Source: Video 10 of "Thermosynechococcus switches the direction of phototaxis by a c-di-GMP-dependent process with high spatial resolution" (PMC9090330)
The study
The authors film single cells of the thermophilic cyanobacterium Thermosynechococcus vulcanus on glass under a microscope, shine coloured light on them from the side, and test which photoreceptor genes affect how the cells move.

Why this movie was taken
It is one of a set giving the same light programme to wild type and to mutants lacking one photoreceptor. These cells are ΔsesB: they lack SesB, a photoreceptor known from earlier work to break down the second messenger c-di-GMP. There is no fluorescent marker; cells appear dark on grey, imaged with dim near-infrared light (850 nm) and a 10x objective. The stage is normally held at 45 °C. Side light comes from the right: green from 0 to 4 min, green plus blue from 4 to 8 min, green from 8 to 12 min. The printed clock (read as min:s) runs from -01:00 to 13:56, about 4 s per frame. Single panel, 750 × 563 µm.

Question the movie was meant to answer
How do cells without SesB move and arrange themselves before, during and after each light phase?

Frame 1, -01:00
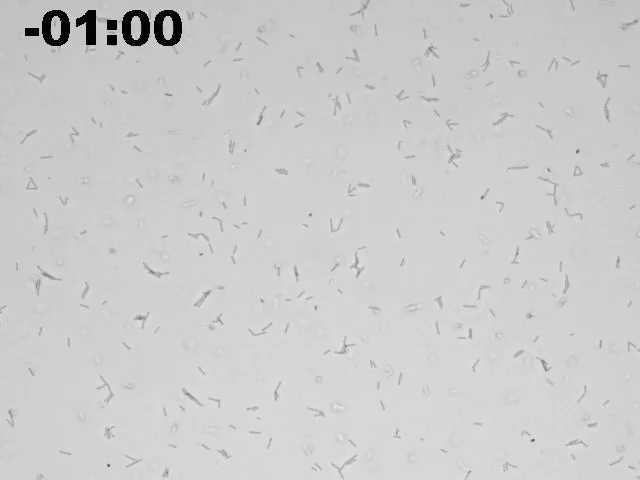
Each rod here is a single *T. vulcanus* cell, a photosynthetic bacterium that has no flagella and crawls on surfaces with type IV pili. From other work, these fibres extend from the cell poles, grip the surface and retract, dragging the cell along. To steer by light, a cell must sense where light comes from and bias which pili pull. Blue/green-sensitive photoreceptors also adjust c-di-GMP, a messenger that in this species promotes cell aggregation and sessile behaviour when it is high. SesB normally degrades c-di-GMP, so these mutants may hold more of it, depending on how far other enzymes compensate. The programme asks whether they can still move directionally under green light, and change direction when blue is added and then removed.

One minute before the side light, the population shows no common orientation: rods point every way and lie across the whole field. Many are single, while others touch in chains, V shapes, side-by-side rafts and small clumps. Such contacts could reflect incomplete separation after division, adhesion or chance settling, so they do not by themselves show raised c-di-GMP. Faint, ring-like cells lie out of the focal plane and are probably not on this glass surface. A single frame cannot show whether the cells are already crawling; it gives the unbiased starting arrangement.

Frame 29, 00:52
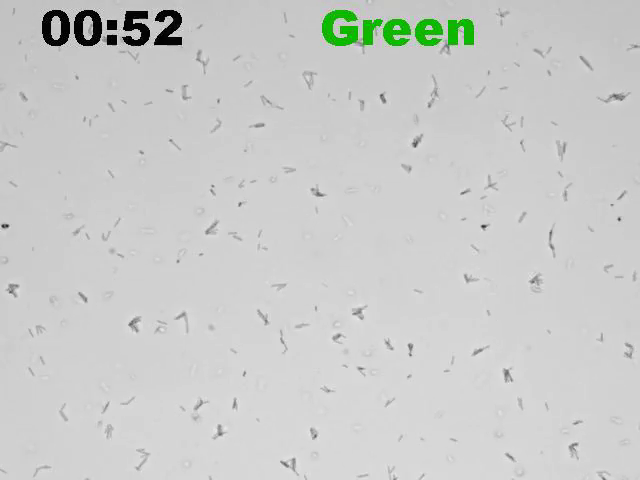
The ΔsesB cells have begun crawling away from the lamp: their first response to green alone is negative phototaxis. Before green, about three quarters of followable rods and groups moved at any time, equally toward and away from the lamp, which fits undirected pilus pulling, so losing SesB does not stop motility. When green comes on, fewer of them move for some 20 s. Then from about 00:28 most followable groups shift away from the lamp together, fastest near 00:36–00:48, and by 00:52 many have covered 15–35 µm. Fixed specks on the glass stay put, which excludes drift.

This is the wrong way for green: wild-type cells in the matching movie head lampward by 00:36. High c-di-GMP left by the missing SesB probably biases pili toward the shaded side, although it was not measured.

Cells also gather. Isolated rods fall slowly before green and faster after it, and dense, dark bundles become more prominent, so light speeds up a process already under way. Neighbours probably catch one another by pili or sticky surfaces; some short, dark profiles may instead be overlapping or tilted cells. No common rod orientation appears.

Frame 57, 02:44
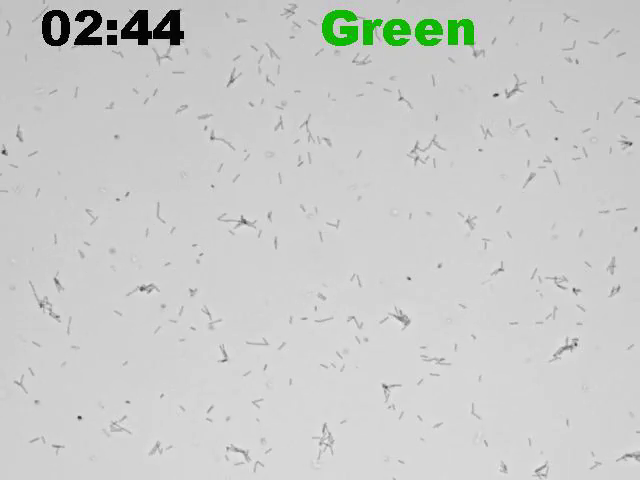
The ΔsesB cells have switched from negative to positive phototaxis under unchanged green, so SesB is not needed to steer toward green light but something is slow to set the direction without it. Clusters shift roughly 20–35 µm away from the lamp until about 01:12, so the backward step was a true, brief negative phototaxis. They then move both ways, and from about 01:48 a lampward majority builds. By 02:44 groups across the field are heading lampward, some having covered 60–70 µm at about 1–2 µm/s, while fixed specks rule out drift.

Wild-type cells in the matching movie go lampward from the start, whereas ΔsesC cells retreat and stay mostly backward under green. The delay is therefore probably the time another green-responsive enzyme, most likely SesC, needs to bring c-di-GMP down alone. Rods still point in all directions while groups advance, so cells need not align with the light; pili at either pole could pull sideways.

Many more single rods now lie in focus, faint rings are rarer, and several dense bundles have loosened into open networks. Cells are probably landing and separating, though a focus change may contribute. Aggregation thus eases as the lampward bias sets in.

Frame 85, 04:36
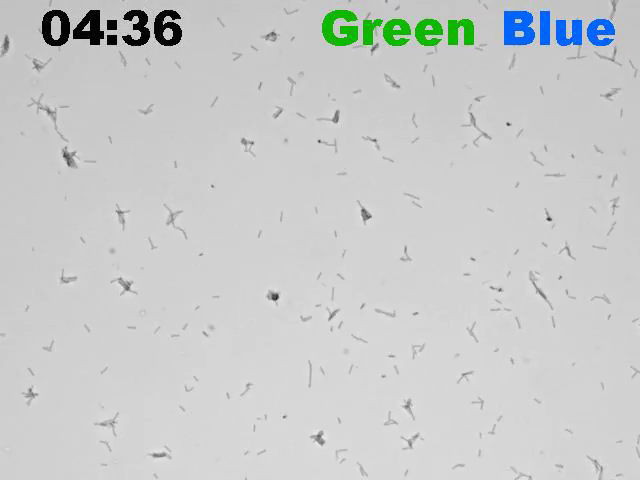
The ΔsesB cells keep up positive phototaxis through the rest of the green phase, but half a minute of blue stops it and the first backward steps appear by 04:36. Followable clusters travel lampward at roughly 1–1.5 µm/s, and several cover another 35–50 µm after blue comes on, nearly all of it by about 04:24. Mean lampward speed of the groups then falls to almost nothing by 04:28–04:32, and in the last step more groups move away from the lamp than toward it. A single rod and a faint spot near the centre hold their places from 03:40 while groups pass by, so this is crawling, not drift, and not every cell takes part.

Some groups also tighten. A loose central group packs into a dark knot before blue begins and stays compact, while an elongated bundle contracts into another knot between 04:16 and 04:36. Blue therefore cannot be the sole cause; pili retracting between neighbours could pull them together, or rods may tilt upright.

In other work, blue activates the c-di-GMP-making enzyme SesA (PMC5871770). Its product is probably building up here, cancelling the lampward pilus bias before it can reverse it.

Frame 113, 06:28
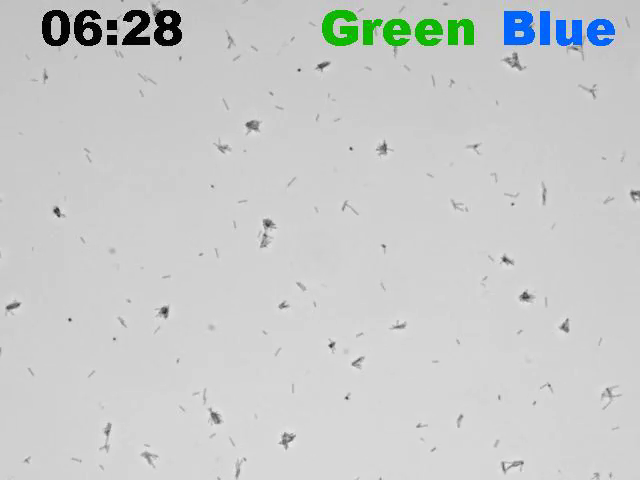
The ΔsesB cells have reversed into negative phototaxis, so blue overrides their attraction to green without SesB. Net movement turns backward about 35 s after blue comes on and is general by 04:56, sooner than the lampward turn under green alone. By 06:28 the dark central knot and many other groups have travelled about 95–140 µm away from the lamp, at roughly 1 µm/s. A few barely advance, and one rod and a faint spot stay put, which rules out drift.

SesA is the likely driver: in the matching ΔsesA movie cells keep going lampward under blue. Its c-di-GMP would build up and switch pilus pulling to the shaded side. Wild-type groups in the matching movie turn some 15–20 s later, so SesB's absence may hasten the switch slightly, though one movie of each cannot settle it.

Aggregation increases too. Loose stars and a chain contract into dark knots, and fewer rods remain single. One group becomes a round dot at 05:12, then an elongated bundle while travelling, so its rods probably tip upright and settle. The knots keep moving, so clumping here is not settling down.

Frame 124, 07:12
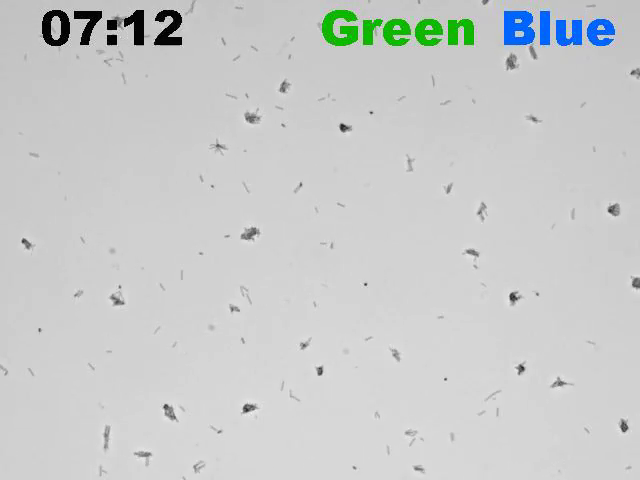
The ΔsesB cells sustain negative phototaxis more than three minutes into blue, so the reversal was not a transient shock. Most followable groups travel another 40–60 µm away from the lamp in 44 s, about 1–1.3 µm/s, with no sign of slowing as a population. Signalling has probably settled into a state, perhaps SesA-driven high c-di-GMP, that keeps pilus pulling biased to the shaded side.

Groups also grow by capture. Two central groups fuse by 06:44, and the joint bundle swings from across the light axis to along it by 07:04, yet advances only about 20 µm, perhaps because its cells pull against one another. A lower cluster picks up a neighbouring rod as a projecting arm, then draws it in. But a pair of side-by-side rods splays into a V while travelling about 65 µm, and one star stays open, so contacts remain changeable.

Several single rods and a few groups hardly move, so responsiveness, grip or pilus activity differs between cells.

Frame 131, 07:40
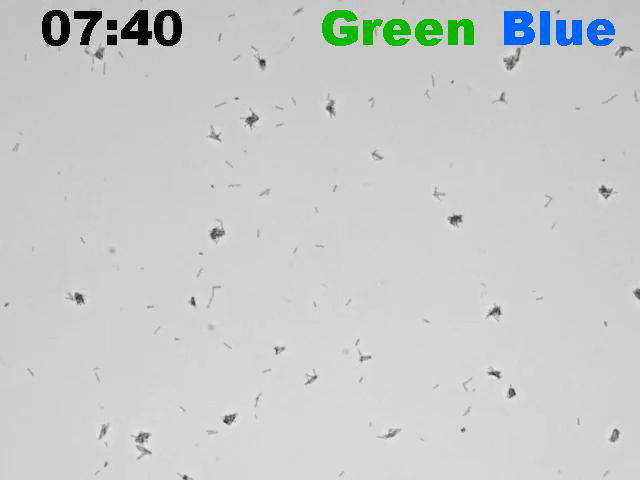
The ΔsesB cells hold negative phototaxis near the end of blue, with no visible adaptation. The central knot and the large group farther from the lamp each crawl about 40–45 µm away in 28 s, and a small star covers about 50 µm. Response remains uneven: one large bundle and several rods stay put, and one single rod wanders about 20 µm lampward.

Pulling between neighbours can override the light bias. One group moves mainly across the light axis, fastest between 07:24 and 07:32, meets the group beside it, and by 07:36 they form one knot that continues away. Pili reaching between the groups could do this, though a chance encounter is possible.

Packing is reversible: two compact groups open into spiky clusters, while a spread star tightens. One retreating rod apparently becomes a dark dot at 07:32 and lies flat again at 07:36, supporting the idea that dark dots are upright cells, held at one pole. Thus, darkness alone cannot measure aggregation.

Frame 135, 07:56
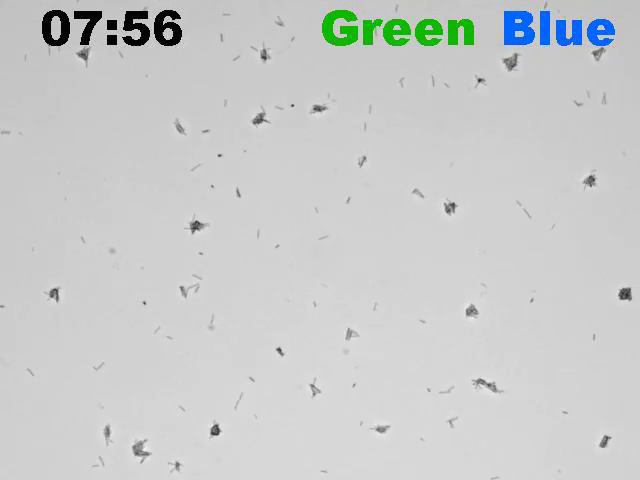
The ΔsesB cells keep up negative phototaxis to within seconds of the end of blue, so they show no adaptation over this phase. The central knot, the knot beyond it and a compact cluster nearer the lamp each crawl another 23–28 µm away in 16 s, about 1.4–1.8 µm/s. Fixed rods and a stationary faint spot again exclude drift. One large bundle stays put, and another shifts about 10 µm lampward.

Clusters are still merging. Two bundles touch end to end by 07:48 and form one elongated aggregate that moves away from the lamp; another neighbouring pair joins by 07:44. Pili pulling between neighbours probably help, though chance contact is possible. Cohesion is not uniform: a V-shaped pair unfolds into a line by 07:52 and appears to be parting at 07:56.

Two single cells shrink to dark dots and lie flat again within about 8 s, strengthening the case for brief upright standing on one pole. Probably the blue-induced c-di-GMP state still holds; its decay rate can be tested once blue goes off.

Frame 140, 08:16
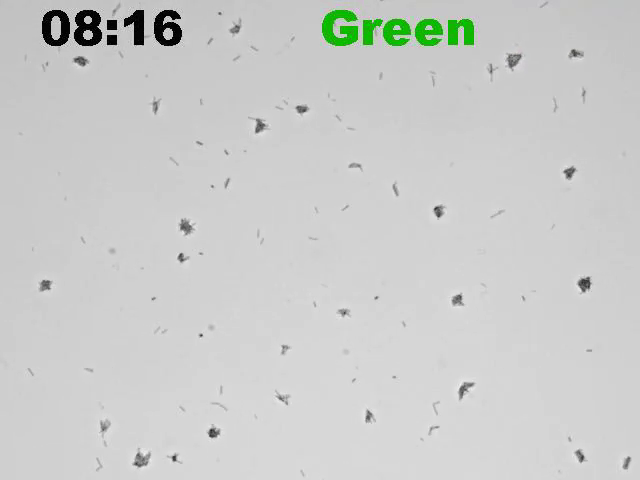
The ΔsesB cells keep up negative phototaxis for the first 16 s after blue ends, so removing the signal does not immediately release the bias. The large knot nearest the lamp crawls about 45–50 µm farther away in 20 s, showing that pili still pull strongly. Several other knots cover only 10–25 µm and nearly stall after about 08:08, while fixed rods and faint spots hold their places. That may be the first weakening of the backward bias, but no common lampward turn has begun. Probably c-di-GMP made under blue persists, or pilus control lags behind it; lacking SesB could slow its breakdown, but only wild type can show this.

Clusters still pull themselves together. The elongated aggregate folds into a compact V, and an open group contracts by 08:12 while moving about 35 µm across the light axis toward the central knot, without joining it by 08:16. The pair that seemed to be parting at 07:56 instead stays joined, repeatedly bending and straightening as it retreats, so its contact works like a flexible hinge.

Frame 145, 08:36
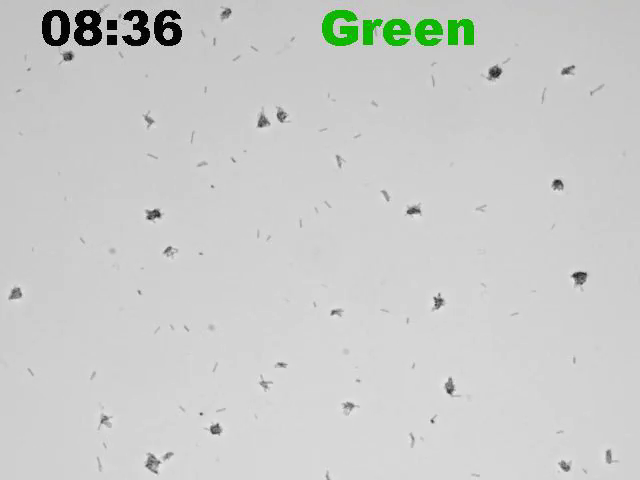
The ΔsesB cells still run negative phototaxis 36 s after blue ended, and the weakening I suggested at 08:16 now looks like a brief pause: the central knot crawls about another 30 µm away from the lamp, and knots on its far side cover 35–40 µm in 20 s. Many other groups retreat 15–25 µm while faint spots stay fixed. Movement is jerky, probably because pili grip and release in bursts. The backward state thus outlasts its trigger, probably because c-di-GMP made under blue has not been cleared, or pilus control lags behind it.

The response is uneven: one compact cluster holds its place, and a large bundle moves about 10 µm lampward as the smaller group beside it closes in. As such moves are local, they do not show a return to positive phototaxis.

Capture continues too. A big knot nearer the lamp catches the neighbouring star by about 08:28 and draws it in by 08:36. Another group tightens to a dark spot near 08:24, then opens into a loose network, so ending blue does not uniformly disperse clusters.

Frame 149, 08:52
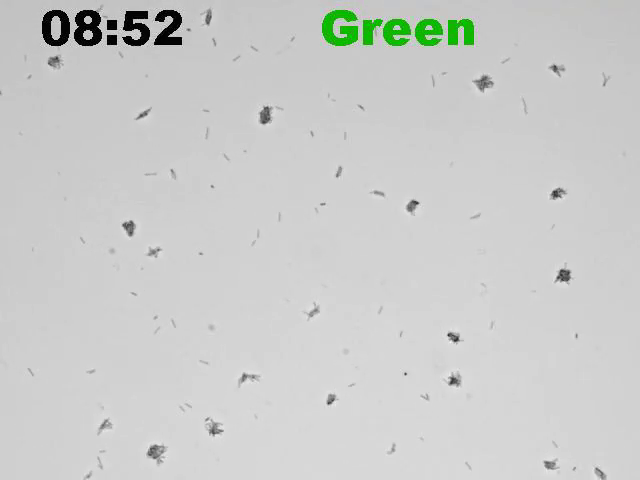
The ΔsesB cells remain mostly in negative phototaxis 52 s after blue ended, so green alone has not yet restored attraction to the lamp. Several groups crawl another 15–30 µm away in 16 s, and the one farthest from the lamp leaves the field, while faint spots stay fixed. Others, including the central knot, barely advance. That could be the bias weakening, but earlier stalls proved brief and no common lampward turn has begun. Persistent c-di-GMP or slow reorganisation of pilus activity could explain the lag. At the start of green, too, these cells ran backward before turning lampward, whereas wild-type groups in the matching movie have about stopped retreating by this time; slow c-di-GMP clearance without SesB would fit both.

Aggregation still proceeds under green. Three neighbouring pairs merge, the first by 08:44, so fusion does not require blue to be on. Two more groups close their gap from about 100 to 50 µm, one moving mainly across the light axis and slightly lampward. Pili might link them, but independent crawling is equally possible at this distance. A single retreating rod shrinks to a dark dot at 08:52, consistent with it standing on one pole, so upright standing also continues without blue.

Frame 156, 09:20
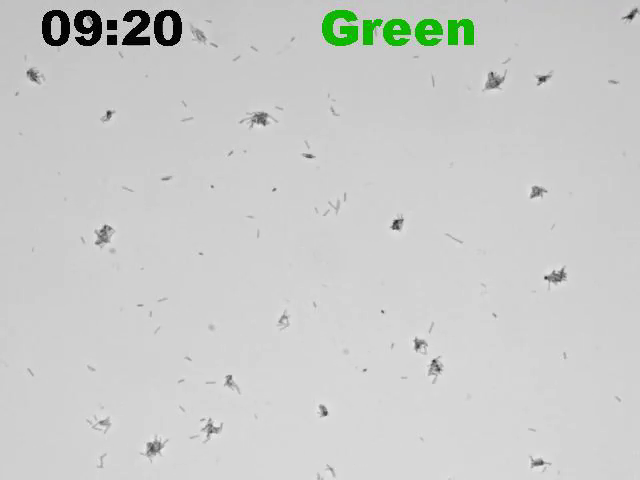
The ΔsesB cells still run negative phototaxis 80 s after blue ended, but the response is becoming more uneven. The central knot and many other groups retreat about 15–25 µm in 28 s, and a few cover 35–40 µm. Two large knots barely advance, and one bundle drifts about 13 µm lampward. Groups thus move somewhat slower than under blue, probably as the backward pilus bias fades. No common turn has come, although wild-type groups in the matching movie are already edging lampward by now. Slow c-di-GMP clearance without SesB could explain the difference, but one movie of each strain cannot prove it.

Cohesion changes both ways. One large and one small cluster merge by 09:08, and the two groups approaching each other earlier close to about 30 µm. Meanwhile several dense knots, including a nearly stalled one, spread into open forms with projecting rods, perhaps an early loosening of adhesion. One group sheds a projecting rod by 09:20. A small unit, briefly a dark dot at 09:00, lies flat and unfolds into an end-to-end chain, so standing units can contain more than one cell.

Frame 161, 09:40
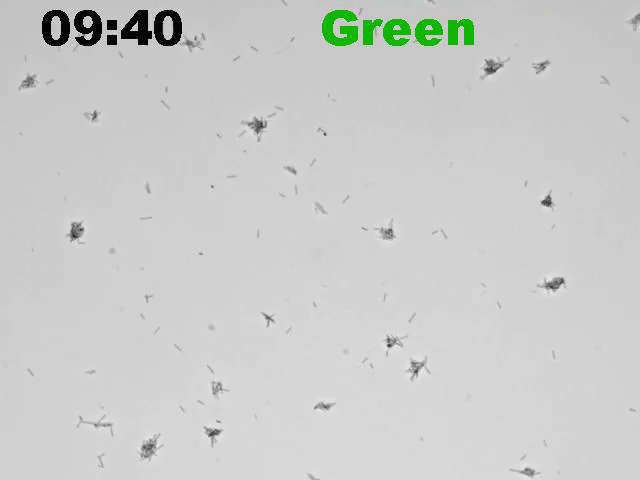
The ΔsesB cells stay in negative phototaxis through nearly all of this interval, and only in its last seconds, 100 s after blue ended, does the shared retreat start to give out. About half the followable groups back away, six or so by 18–33 µm, at a mean near 0.5 µm/s until about 09:36. Others nearly stall or crawl mainly across the light axis. One compact group edges about 10 µm lampward, and a single rod crosses diagonally with a lampward component of about 20 µm. Faint spots stay fixed, so the spread is biological. The backward pilus bias thus outlives blue by more than a minute and a half, probably while c-di-GMP falls slowly; the few lampward moves could be random crawling.

Loosening continues. The cluster farthest from the lamp extends one rod and releases it by 09:32; a compact group opens into a line, and a loose group below stretches into a chain about 40 µm long. The two groups that had closed to about 30 µm both retreat and end slightly farther apart, weakening my suggestion that pili linked them. Adhesion may be easing, but cells released under green still remain near their clusters.

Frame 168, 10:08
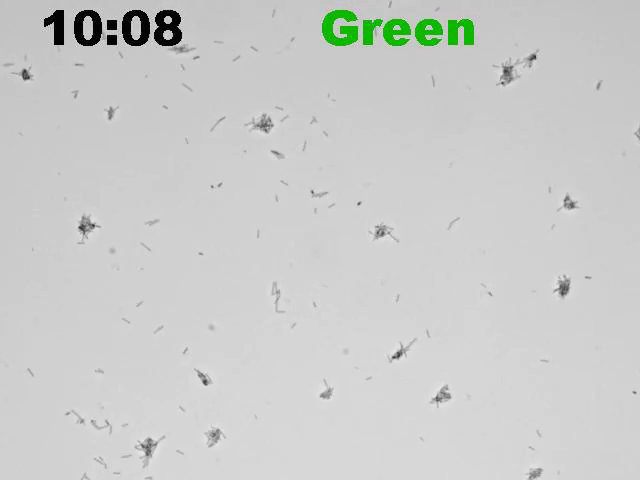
The ΔsesB cells are beginning to return to positive phototaxis, about two minutes after blue ended. Just after 09:40 the groups have no shared direction; then a partial turn starts. One group near the lamp gains about 25 µm lampward, mostly by 09:56, another advances steadily about 27 µm while also moving sideways, and the group farthest from the lamp, on the central level, creeps about 12 µm. Several large groups barely advance and one still retreats about 17 µm, while faint spots and some single rods stay fixed. The lampward trend is still weak, so some of these moves could be random crawling. At the start, too, green needed nearly two minutes to draw these cells lampward after a spell of retreat. That repeat suggests one slow step behind both, probably c-di-GMP clearance without SesB, though slow rebuilding of pilus bias would also fit; SesC could do the clearing.

Cohesion is also weakening in places. The long chain breaks into two pieces, a small star opens into a loose, bent chain, and more separate rods lie around and between clusters, probably shed cells with some new arrivals. Yet two neighbouring groups near the lamp converge from opposite directions and touch by 10:08, so capture continues.

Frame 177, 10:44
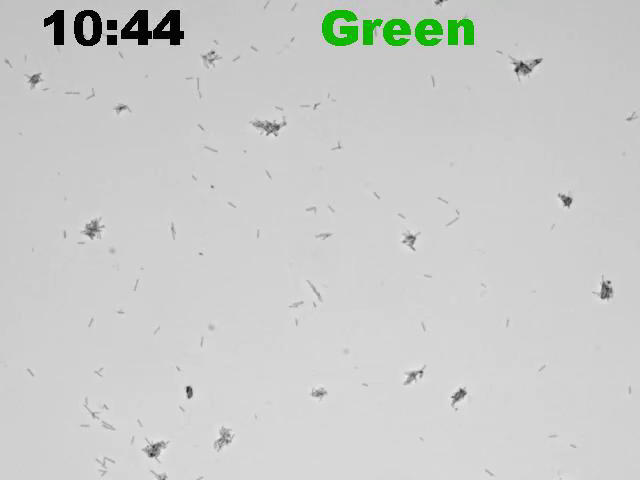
The ΔsesB cells have clearly re-established positive phototaxis, nearly three minutes after blue ended. One large group near the lamp crawls about 50 µm lampward in 36 s, the central group about 30 µm, and many others 7–25 µm, while faint spots stay fixed. SesB is therefore not essential for recovery; probably other enzymes, such as SesC, lower c-di-GMP while pilus control resets. The response is still mixed: one large group near the lamp stalls, and two smaller ones edge 8–16 µm away from it.

Cohesion also varies locally. The loose bent chain travels about 45 µm lampward as it separates into smaller pieces, and the chains farthest from the lamp scatter into shorter units. Yet the two groups that touched at 10:08 draw into one body, and another cluster captures a neighbouring bundle by about 10:20. Green thus permits both loosening and capture. A single cell shrinks to a dark dot at 10:28 and lies flat again by 10:36, so brief upright standing probably persists during positive phototaxis too.

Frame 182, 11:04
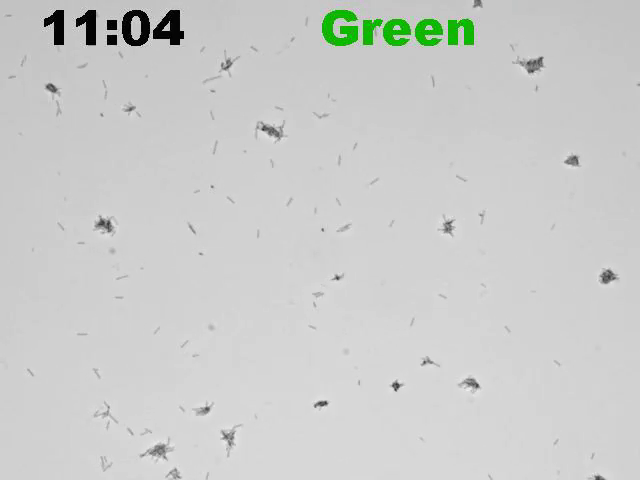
The ΔsesB cells continue positive phototaxis three minutes after blue ended, but unevenly. The central group gains about 44 µm lampward in 20 s, moving fastest, at about 4–5 µm/s, between 10:52 and 10:56 while tightly packed, before opening into a star. A group at the field's edge gains about 40 µm, many others only 5–20 µm, and the large chain-like group barely advances. One compact group near the lamp crawls about 45 µm, almost entirely across the light axis. Faint spots stay fixed. Such bursts and sideways runs probably reflect how well pilus pulls add up within each group, on top of a weak shared bias.

Green also permits fission: one group splits by 10:56, its open half edging lampward while its compact half retreats about 14 µm, as expected if cells pulled in opposing directions. A dense dark knot spreads into a loose bundle. Yet scattered chain pieces gather into a star, so loosening is not uniform. Easing adhesion as c-di-GMP falls could contribute, but shifting pilus tension would suffice.

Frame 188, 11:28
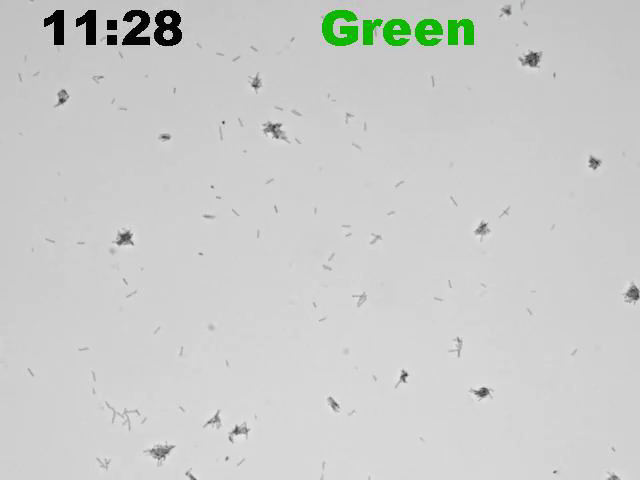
The ΔsesB cells have consolidated positive phototaxis: nearly every followable group now moves lampward, and none clearly retreats, unlike at 10:44. The central group gains about 41 µm in 24 s and several others 25–40 µm, up to about 1.7 µm/s, as fast as many groups under blue. A few large groups barely advance, perhaps because their cells pull against each other, and faint spots stay fixed.

Single cells steer too. Several isolated rods on the lamp side of the field crawl 20–30 µm lampward, so the response does not depend on clustering. One swings from across the light axis to along it and back while advancing, supporting steering by biased pilus pulling rather than by aligning the body. At least one neighbouring rod stays put.

Small clusters loosen further. A dark clump unfolds into an open V-like group while advancing, and the star assembled from chain pieces spreads back into a branched chain, so that gathering was temporary. Falling c-di-GMP probably contributes, but larger bundles stay cohesive.

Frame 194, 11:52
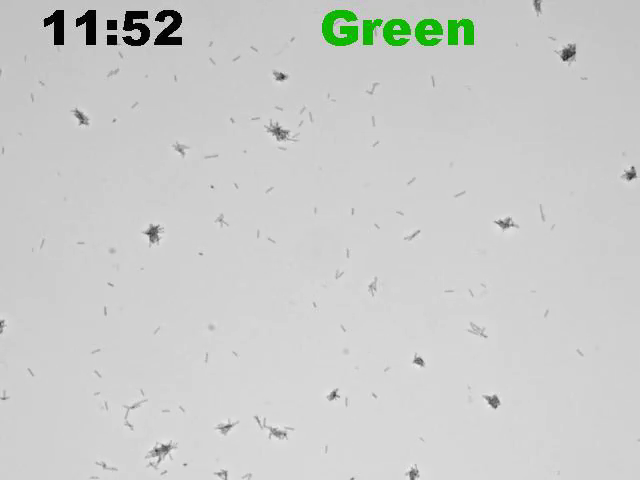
The ΔsesB cells sustain positive phototaxis to within seconds of the end of green, nearly four minutes after blue ended, so their recovery is stable even without SesB. Several groups crawl another 27–44 µm lampward in 24 s, about 1.1–1.8 µm/s, as fast as before. One at the lamp-side edge leaves the field, while others enter from the far edge. The large branched bundles barely advance; a single rod and the faint spots stay fixed.

Steering still does not require alignment. A pair near the lamp repeatedly folds and straightens while travelling about 43 µm lampward and passing a cluster. One rod nearby swings through a wide angle but gains only about 8 µm, probably because its pili pull it around an attached point.

The branched chain keeps shedding rods and a compact clump opens into a star, yet a few scattered rods gather into a new small star. Low c-di-GMP probably favours this loosening, but contacts remain reversible.

